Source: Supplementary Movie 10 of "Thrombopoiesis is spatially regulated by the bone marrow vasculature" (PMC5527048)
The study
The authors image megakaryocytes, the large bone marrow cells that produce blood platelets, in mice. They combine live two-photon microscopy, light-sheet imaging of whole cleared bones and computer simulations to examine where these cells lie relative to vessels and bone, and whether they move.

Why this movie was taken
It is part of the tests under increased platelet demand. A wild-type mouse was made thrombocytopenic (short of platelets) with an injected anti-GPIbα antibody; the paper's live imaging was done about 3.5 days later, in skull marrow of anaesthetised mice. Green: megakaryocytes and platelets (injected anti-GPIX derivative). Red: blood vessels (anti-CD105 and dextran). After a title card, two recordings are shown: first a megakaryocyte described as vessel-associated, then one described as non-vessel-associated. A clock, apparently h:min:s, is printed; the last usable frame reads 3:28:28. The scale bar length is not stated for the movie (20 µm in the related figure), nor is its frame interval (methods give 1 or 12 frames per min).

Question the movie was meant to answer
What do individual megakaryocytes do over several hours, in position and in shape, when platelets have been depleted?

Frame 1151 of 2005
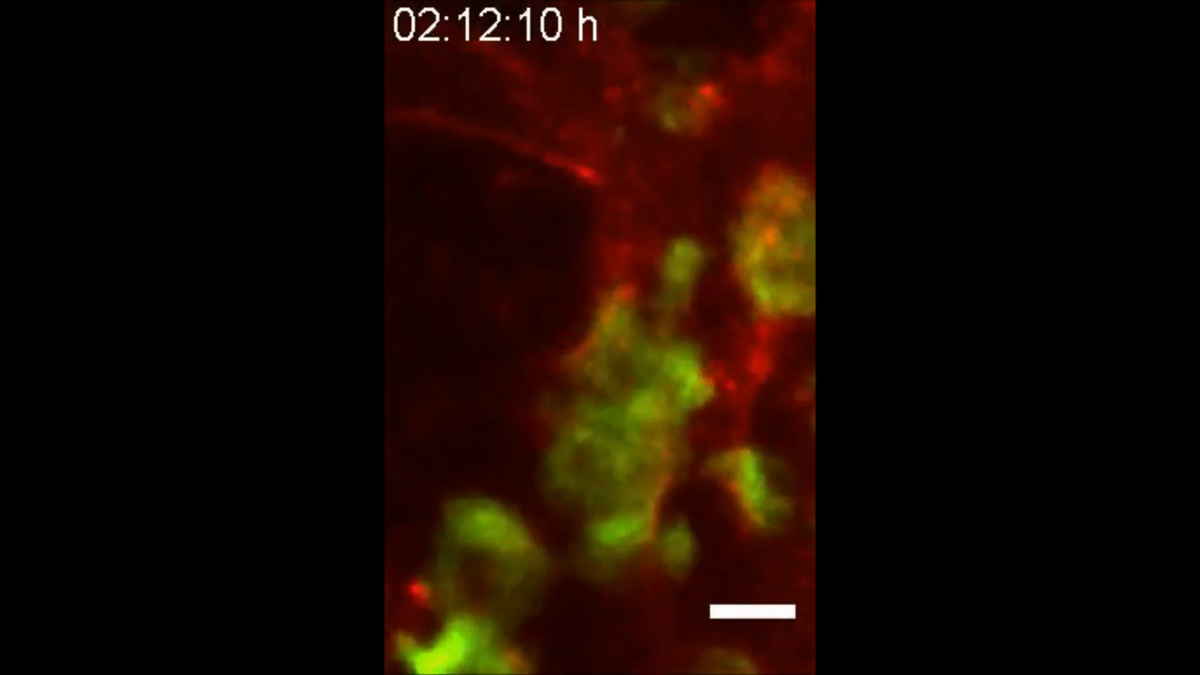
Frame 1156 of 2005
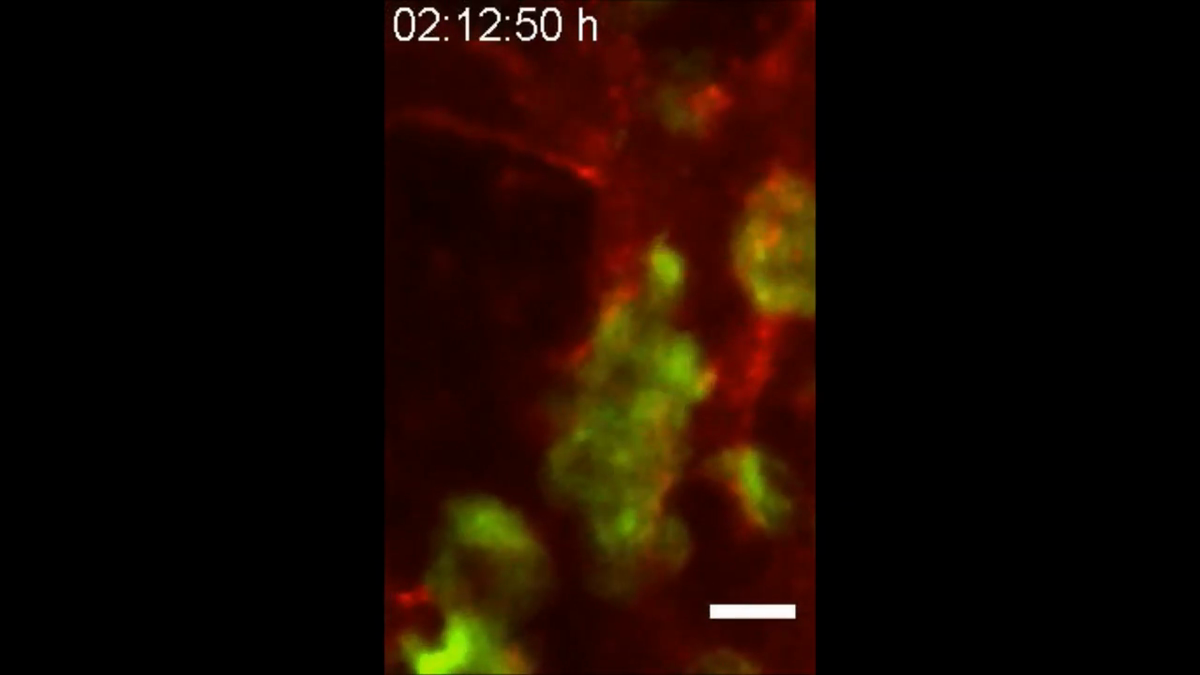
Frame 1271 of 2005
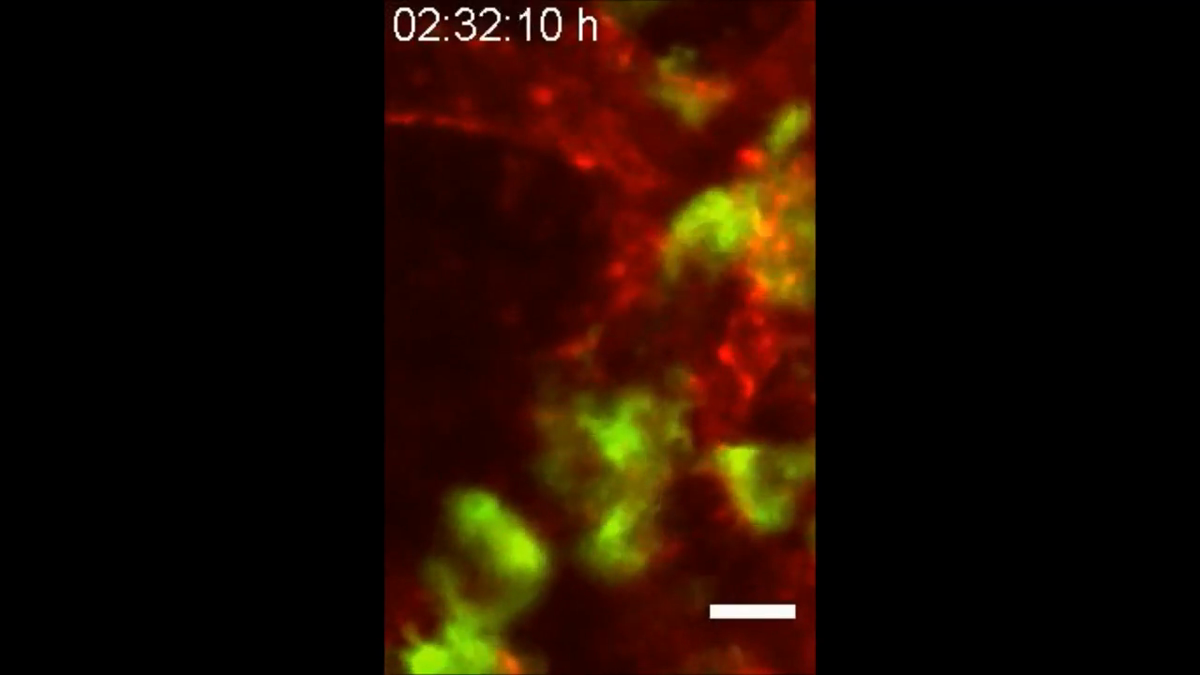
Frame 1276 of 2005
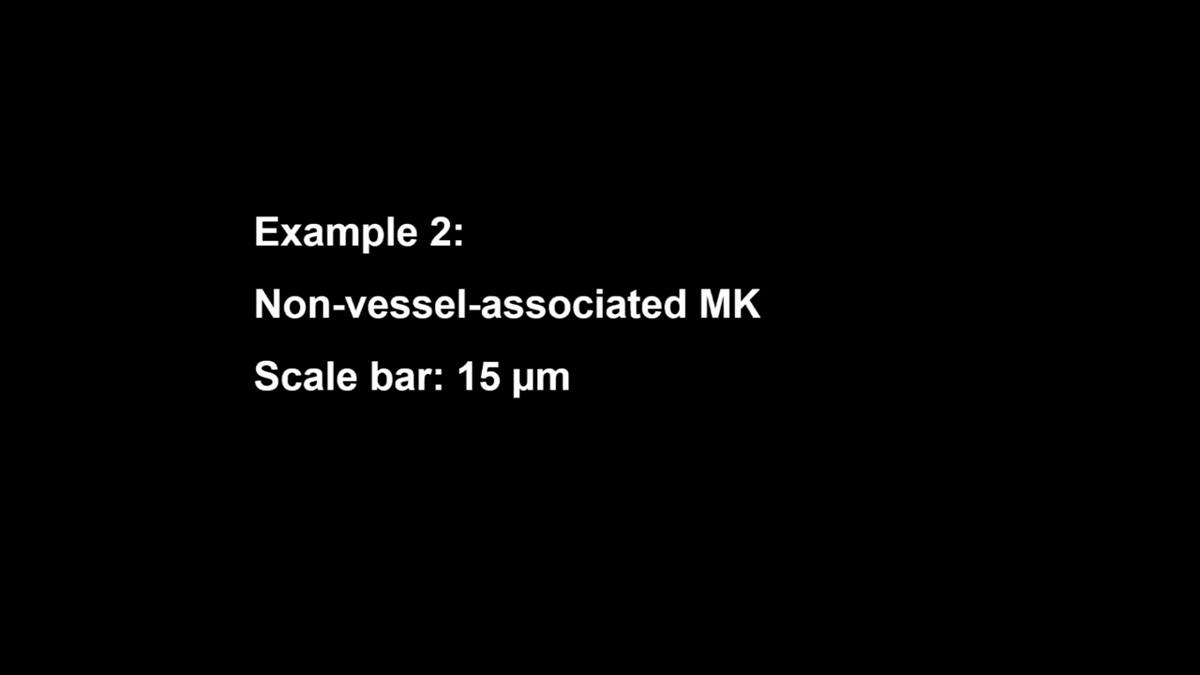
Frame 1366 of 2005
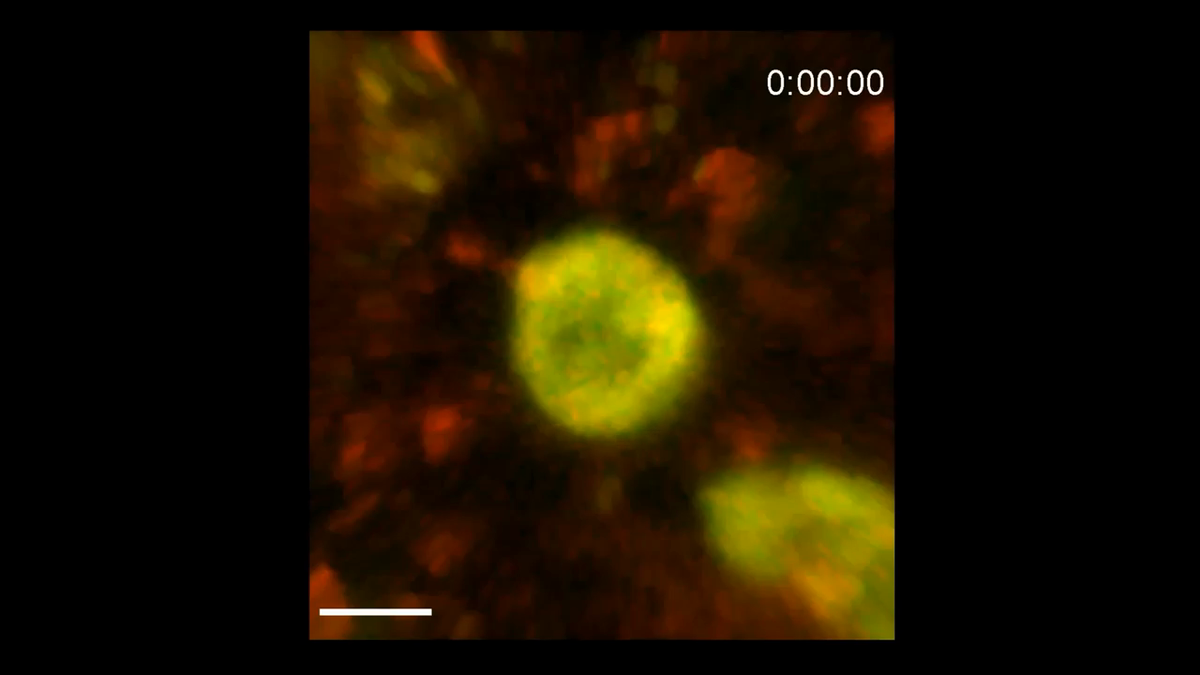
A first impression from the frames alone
After two hours anchored, the cell bulges, stretches and apparently sheds large pieces in cycles a few minutes apart. Seen: a knobbed GPIX process stands in dextran-labelled space at 2:12:10 and 2:12:50, a lobed arch at 2:20, a large lobe joined to streaks at 2:29, and a compact cap set apart from the body by a dim gap at 2:32. Earlier notes, made from denser frames, counted at least three outgrowths, all lost in one direction. Established: marrow megakaryocytes can put thick, large protrusions into sinusoids. Inference: release may come in bursts after a long quiet phase, with each outgrowth using the same exit site. Severing is not proven, because a link could lie out of plane.

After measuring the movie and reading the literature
One megakaryocyte repeatedly loses tips into a vessel
One platelet-forming cell that had stayed put for nearly two hours pushed a thick bulge into a marrow vessel and then, within about 12 minutes, sent out four tips, three of which were seen moving away in the same direction, but a single-plane film cannot prove that any piece was cut free.

What could not be tested comes first. Severing needs volume stacks and a flow tracer, which the film does not offer. The nearest stand-in, projected body area, went against loss: 1134 um2 before and 1137 at the end. So "sheds" stays unproven. The evidence is one cell in one recording.

What is seen is still clear. This megakaryocyte, in a platelet-depleted mouse, stays put and then pushes a dim dome toward the vessel from about 1:50; the tip reaches 61 um along the path by 2:02 without a focus step. Four tips then reach toward the edge megakaryocyte. The weakest in-plane link between dome and edge side, at most 7.7 in the quiet phase, peaks at 47.8, 42.5, 46.0 and 114.4 (2:16:50, 2:20:50, 2:24:10, 2:27:30) and returns to between-event level after three of the four (picture). The fourth ends as a bright cap whose link to the body falls to about lumen level. Three of the four tips travel downstream; the third, a small spur, does not visibly do so. Downstream green never exceeds 1.8 in the quiet phase and later peaks at 15.2, 15.6 and 54.1.

Several results limit this. Focus steps bound the full body of 2:12-2:16 and coincide with the first frames of the first and fourth events; the second is wholly step-free. A knob drew back before the first departure. The dome base fades by the end, so a lasting exit port is not supported. The tips move at about 14-19 um/min and a streak lingers, which suits a tethered strand as well as a free piece. The edge cell overlaps the tips and may contribute. Gaps of 3:20-4:00 by link, or 4 and 6 min by downstream signal, are too few for a rhythm.

My reading is normal thick proplatelet-type protrusion, drawn out in a burst. Flow, detachment and the role of platelet demand are untested. Neither of two cells in the naive movie, nor the non-vessel cell here, does this, but that is too few for a comparison.

Fig 5c shows this cell with its arch and calls it the start of proplatelet formation after 2.5 h; the film shows outgrowth about half an hour earlier. The paper passages and all supplementary legends read do not describe successive departures. PMC6211653 already shows thick protrusions live, including after depletion, with retraction and one detached example. What is left is the order and spacing of tip departures in one cell.

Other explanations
(a) Focus steps make the sequence: 7%. For: steps at 1117, 1153, 1181, 1233, 1245; they explain part of the bulging and touch the start of waves 1 and 3. Against: onset 1037-1093 and wave 2 are step-free. (b) Material belongs to the edge megakaryocyte or comes from upstream: 10%. For: tips merge with its outline, its green rises after 1117, and specks pass near it at about 681-753. Against: each of the tips is first seen joined to the central cell. (c) Extension and retraction or change of plane without release: 40% as a full account of the losses (this includes the tethered case; it overlaps the best explanation). For: body area holds, earlier knob pulled back, spur not seen downstream, and PMC6211653 reports protrude-and-retract. Against: 3 of 4 tips move outward and none of the three returns. (d) Whole-cell rupture: under 3%; body holds to the end. (e) Platelet accumulation or laser damage: about 5%; untested, no markers.

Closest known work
PMC6211653 (opened, passages): nearest. Same: thick megakaryocyte protrusions into sinusoids (>90%), live calvarium imaging including mice platelet-depleted 4 days earlier, protrude-and-retract over 20 min, a detached large protrusion by correlative EM. Left as new: the order and spacing of several tip departures from one cell, n=1, not found in the passages read. PMC11254756 (opened, passages): after depletion, proplatelets or fragmentation with rapid size loss, cell gone within hours; here area holds over the recorded minutes. PMC10572188 (opened, passages): embryonic buds and proplatelets counted per hour and volume; no per-cell spacing in passages read. PMC11186502 (opened, passages): centrosome clustering before proplatelets; nothing on successive release found. PMC8063926 (not opened, abstract only): stages of wall crossing in fixed tissue. Junt and colleagues 2007, cited by the source paper, not opened; it may already show repeated release (lead only).

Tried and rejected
Green excess beyond 45 um as quiet-phase control: rejected, early frames exceed threshold (max 86.0). The red correction could also hide weak early green, since red was brighter then. Thresholded area of the connected cell: rejected, jumps at steps (about 30,000-34,000 px at 1153-1177 against 18,000-24,000 around). Normalising to the left neighbour (ratio 1.09 to 0.81): rejected, that neighbour brightens. Link values of 0.0 in a check (1185, 1213-1221) are an effect of the edge-cell mask and are not used. Edge-cell subtraction failed with a script error; only its picture is used. Link to the edge complex after 1245 not used as evidence of continuity to the body. Movie 1 outline measures vary with brightness; only visual absence used. Wave 3 speed not quoted. Persistent base: dropped, the dome ends at 11.8.

